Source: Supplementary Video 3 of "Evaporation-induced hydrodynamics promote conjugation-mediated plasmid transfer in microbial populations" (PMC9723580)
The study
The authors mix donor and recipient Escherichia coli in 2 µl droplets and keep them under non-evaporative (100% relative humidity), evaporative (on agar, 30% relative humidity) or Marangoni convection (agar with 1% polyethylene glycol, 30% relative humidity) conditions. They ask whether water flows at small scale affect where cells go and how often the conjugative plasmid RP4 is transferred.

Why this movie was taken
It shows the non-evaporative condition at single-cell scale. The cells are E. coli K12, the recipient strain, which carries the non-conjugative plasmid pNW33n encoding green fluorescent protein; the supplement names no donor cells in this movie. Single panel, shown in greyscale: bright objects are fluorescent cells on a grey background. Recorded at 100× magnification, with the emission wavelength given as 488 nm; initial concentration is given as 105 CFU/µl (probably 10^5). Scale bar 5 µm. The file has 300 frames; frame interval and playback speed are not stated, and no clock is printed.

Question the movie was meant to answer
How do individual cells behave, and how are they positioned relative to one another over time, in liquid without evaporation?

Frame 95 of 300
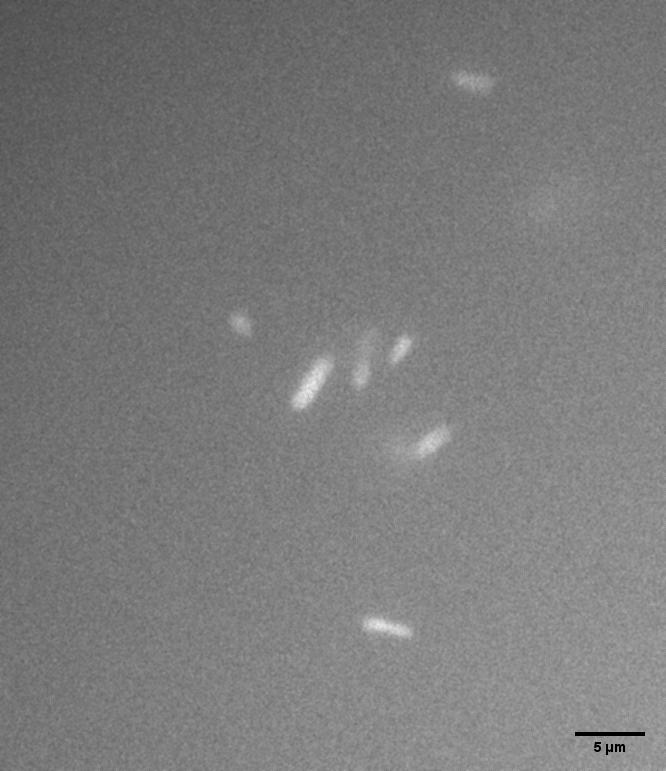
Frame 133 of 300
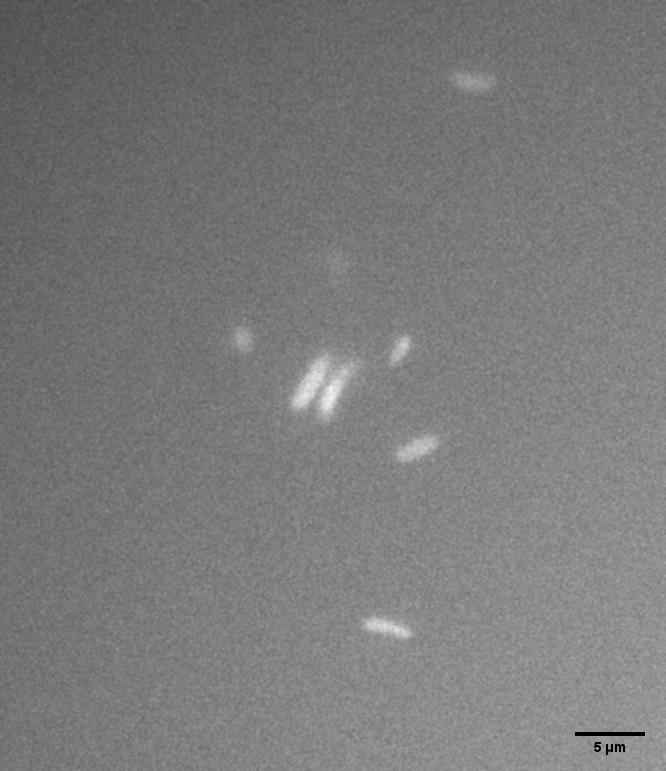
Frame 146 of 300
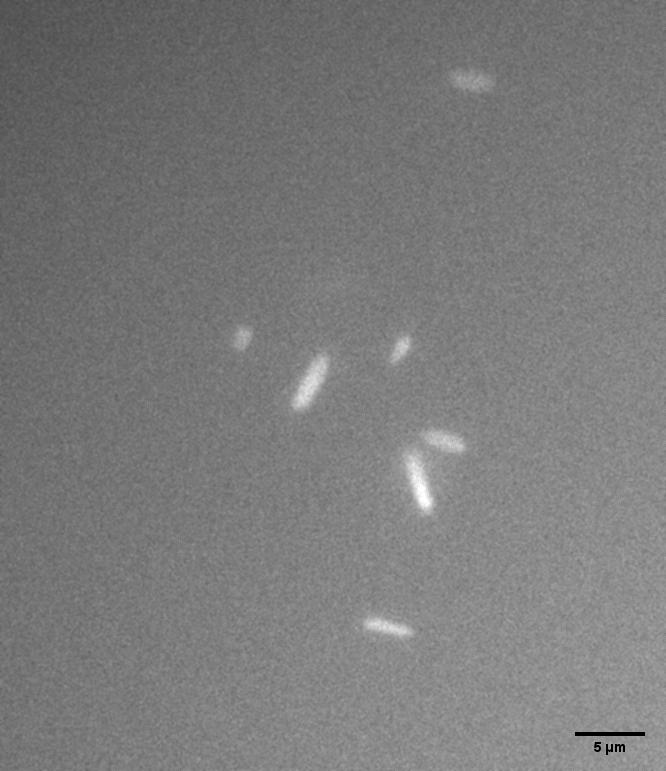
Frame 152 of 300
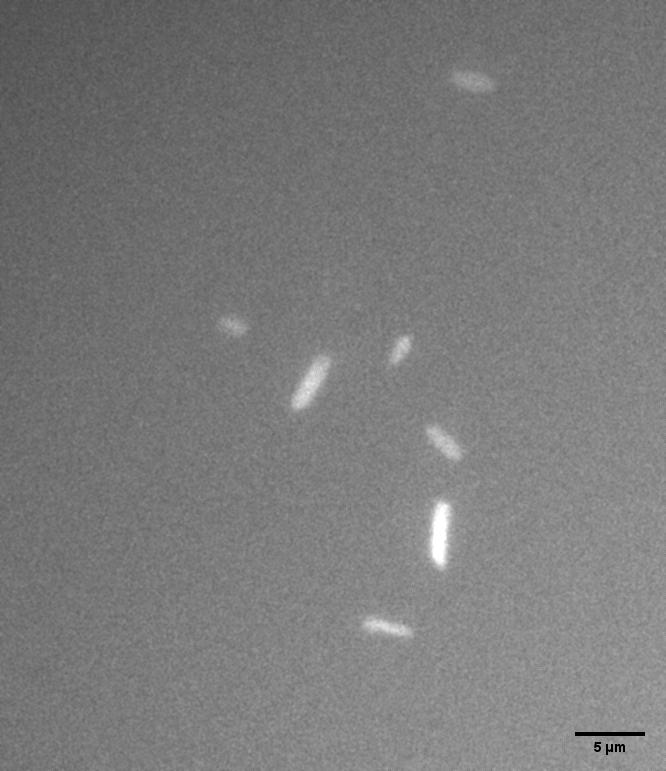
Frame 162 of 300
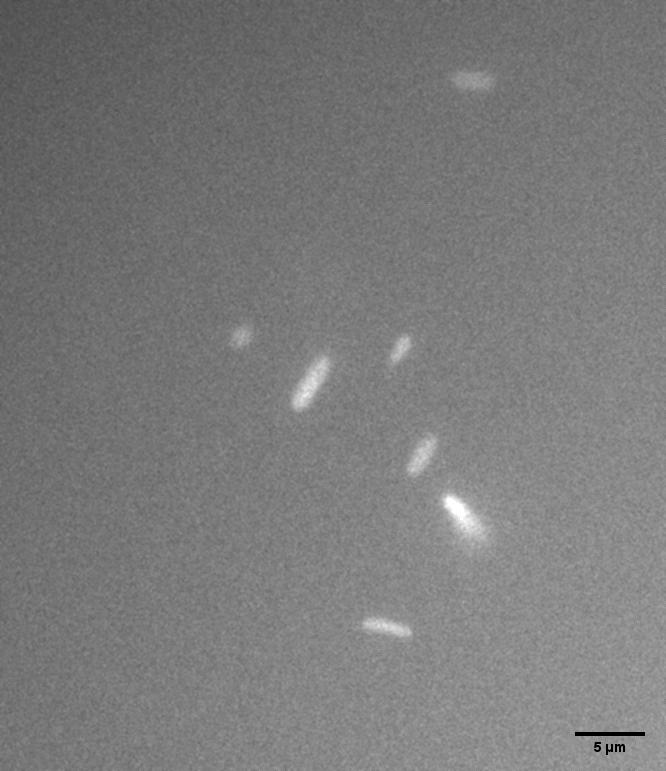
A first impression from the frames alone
The settling cell flips between two slants about its upper pole, then locks into one. Seen in the frames: after its long run the cell stays at one spot. It slants one way at 120, the other way at 129-137, back at 146-154, the other way again at 162-163, and from 168 to 300 it keeps a single slant with small rocking. Its centre shifts by roughly 2 µm between slants while the upper pole stays close to one place. This looks less like smooth damping than switching between two orientations followed by capture of the free pole. Inference: a one-pole attachment may become a second, lateral attachment, so the transition to attachment may be caught live. The alternative is that the wide swings were driven by the newcomer, which was close during 137-168. However, when the swimmer returns to within about 2 µm near frame 226, the cell no longer swings, which favours a real change in attachment.

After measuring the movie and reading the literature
One swimming bacterium pivots on one end, then settles
In this movie one swimming E. coli cell stops, becomes held near one end, swings through about 170 degrees around that end, and then over about 35 frames its swings shrink until it lies almost still.

First, what is missing. This is one cell, of at least five moving cells seen in frames 1-100. No second contact is imaged, there is no frame interval, and the other two movies are 10× droplet views that cannot test it. So the cause of the settling is untested.

What is seen: the cell swims in at 0.36-1.1 µm per frame and stops near frame 83. At first there is no fixed point (83-98). From 119 to 168 one end is held, moving 0.30 µm rms while the other sweeps 1.53 µm. Mean angle steps then fall from 11-12° per frame to 4.1° (169-200) and 1.6° (201-300), near the noise of fixed cells, although the slant still drifts slowly.

The two slants come from sampling by stills. The angle runs continuously over some 250° and lingers near -73, 152 and 42°; a two-group fit is slightly favoured in one window only. The lock at 168 is not sharp either: the cell swings over 47° until about 200, and step and gradual models are nearly tied.

Is the motion the cell's own? The largest sweep, 193° in ten frames, had no neighbour closer than about 5 µm, and step size does not follow neighbour distance (rho -0.03). Swings are more persistent than a shuffled walk (p = 0.0014), though not in 148-168 alone (p = 0.13). One turn, 136-145, coincides with contact and may be a push. Against the reader's main argument, the later close approach touched the tip of the held end, where a push would have little effect; the cell's stillness then proves little.

The simplest account is ordinary attachment: a one-end hold, then restriction. Whether that is added contact (about 50%), lost flagellar drive, or another cause cannot be told; width and length show no change at the transition and brightness only a slow decline.

The paper does not report it. It cites the movie for cells 'unlikely to be collected at a fixed location'; Figs 1, 2, S1 and S2 do not show it. The nearest known result is Pseudomonas held by its flagellum, which stops spinning and lies down along its long axis. Multiple reversible tethers and stronger adhesion at the E. coli old pole are also known. What remains is a single, clear live example in E. coli, of modest interest.

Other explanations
1. Neighbour-driven swings (about 15% as main cause).
For: at 138-147 the swimmer lies within about 0.5 µm (limit of the measure) and the cell turns -135° over 136-145, so this one turn may be a push; neighbours are also near in 91-103. Also for: the only close approach after 168 (224-227, 1 event) met the tip of the HELD end (axial position -1.45 µm), where it has little leverage, so the still cell then (<5° over 219-230) does not show a changed attachment as the reader argued.
Against: the largest single sweep, 118→128 (193°), had no neighbour closer than about 5 µm even at a lower detection threshold, apart from the cell's own faint halo. Step size is unrelated to distance in 84-168 (rho -0.03, p 0.78). Motion falls at 169-200 with no neighbour within 4 µm, but it is also 13.7° at >4 µm in 119-168, so absence of neighbours alone does not explain the calm.

2. Loss of flagellar drive with an unchanged one-pole tether (about 30%). The late slow drift about the same pole fits this too. Needs flagellar label or frame interval; neither exists.

3. Gradual firming of many bonds rather than a discrete second one: nearly tied with steps. A form of the best explanation; open.

4. Switching between two slants (about 5%). Continuous angle record; weak mixture preference in one window only.

5. Artefact (<3%). No repeated or spliced frames (differences 5.19-5.51); fixed rods vary by under 0.08 µm per axis.

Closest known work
Nearest: PMC6855561 (opened): Pseudomonas aeruginosa tethered by its flagellum to antibody-coated slides; most spinning cells stopped and attached along their long axis in 5-15 min. Same: one-end hold with motion, then arrest. Differs: species, antibody tether, full spinning, minutes, mutants tested. What is left as new here: only that one untreated E. coli is followed from swimming arrival to near-arrest in one movie; the mechanism is not tested.

PMC5491521 (opened): adhering bacteria held by multiple reversible tethers; motile strains excluded. Same: progressive restriction. Differs: nanometre vibrations, no arrival or pivot.

PMC5856753 (opened): E. coli adhesion stronger at the old pole. Same: one-pole hold. Differs: growing microcolonies.

PMC7820011 (title in a check, not opened): P. aeruginosa near-wall swimming.

Patchy-adhesion work on E. coli, recalled, was searched for but not found in the index: a lead only.

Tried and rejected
Two preferred angles: no stable pair. Sharp lock at 168: models nearly tied. Neighbour drive as general cause: no correlation. Late approach at 224-227 as proof of a changed attachment: rejected, it reached the held end. First distance measure was contaminated by the cell's own halo and dropped. The lower-threshold check also picks up that halo (peak 4-5, against 60-80 for real neighbours). A check returned nothing and was rerun in parts (19, 23). Brownian test by frame rate: impossible, no clock. Lower-rod angle noise: spoiled by angle wraps.

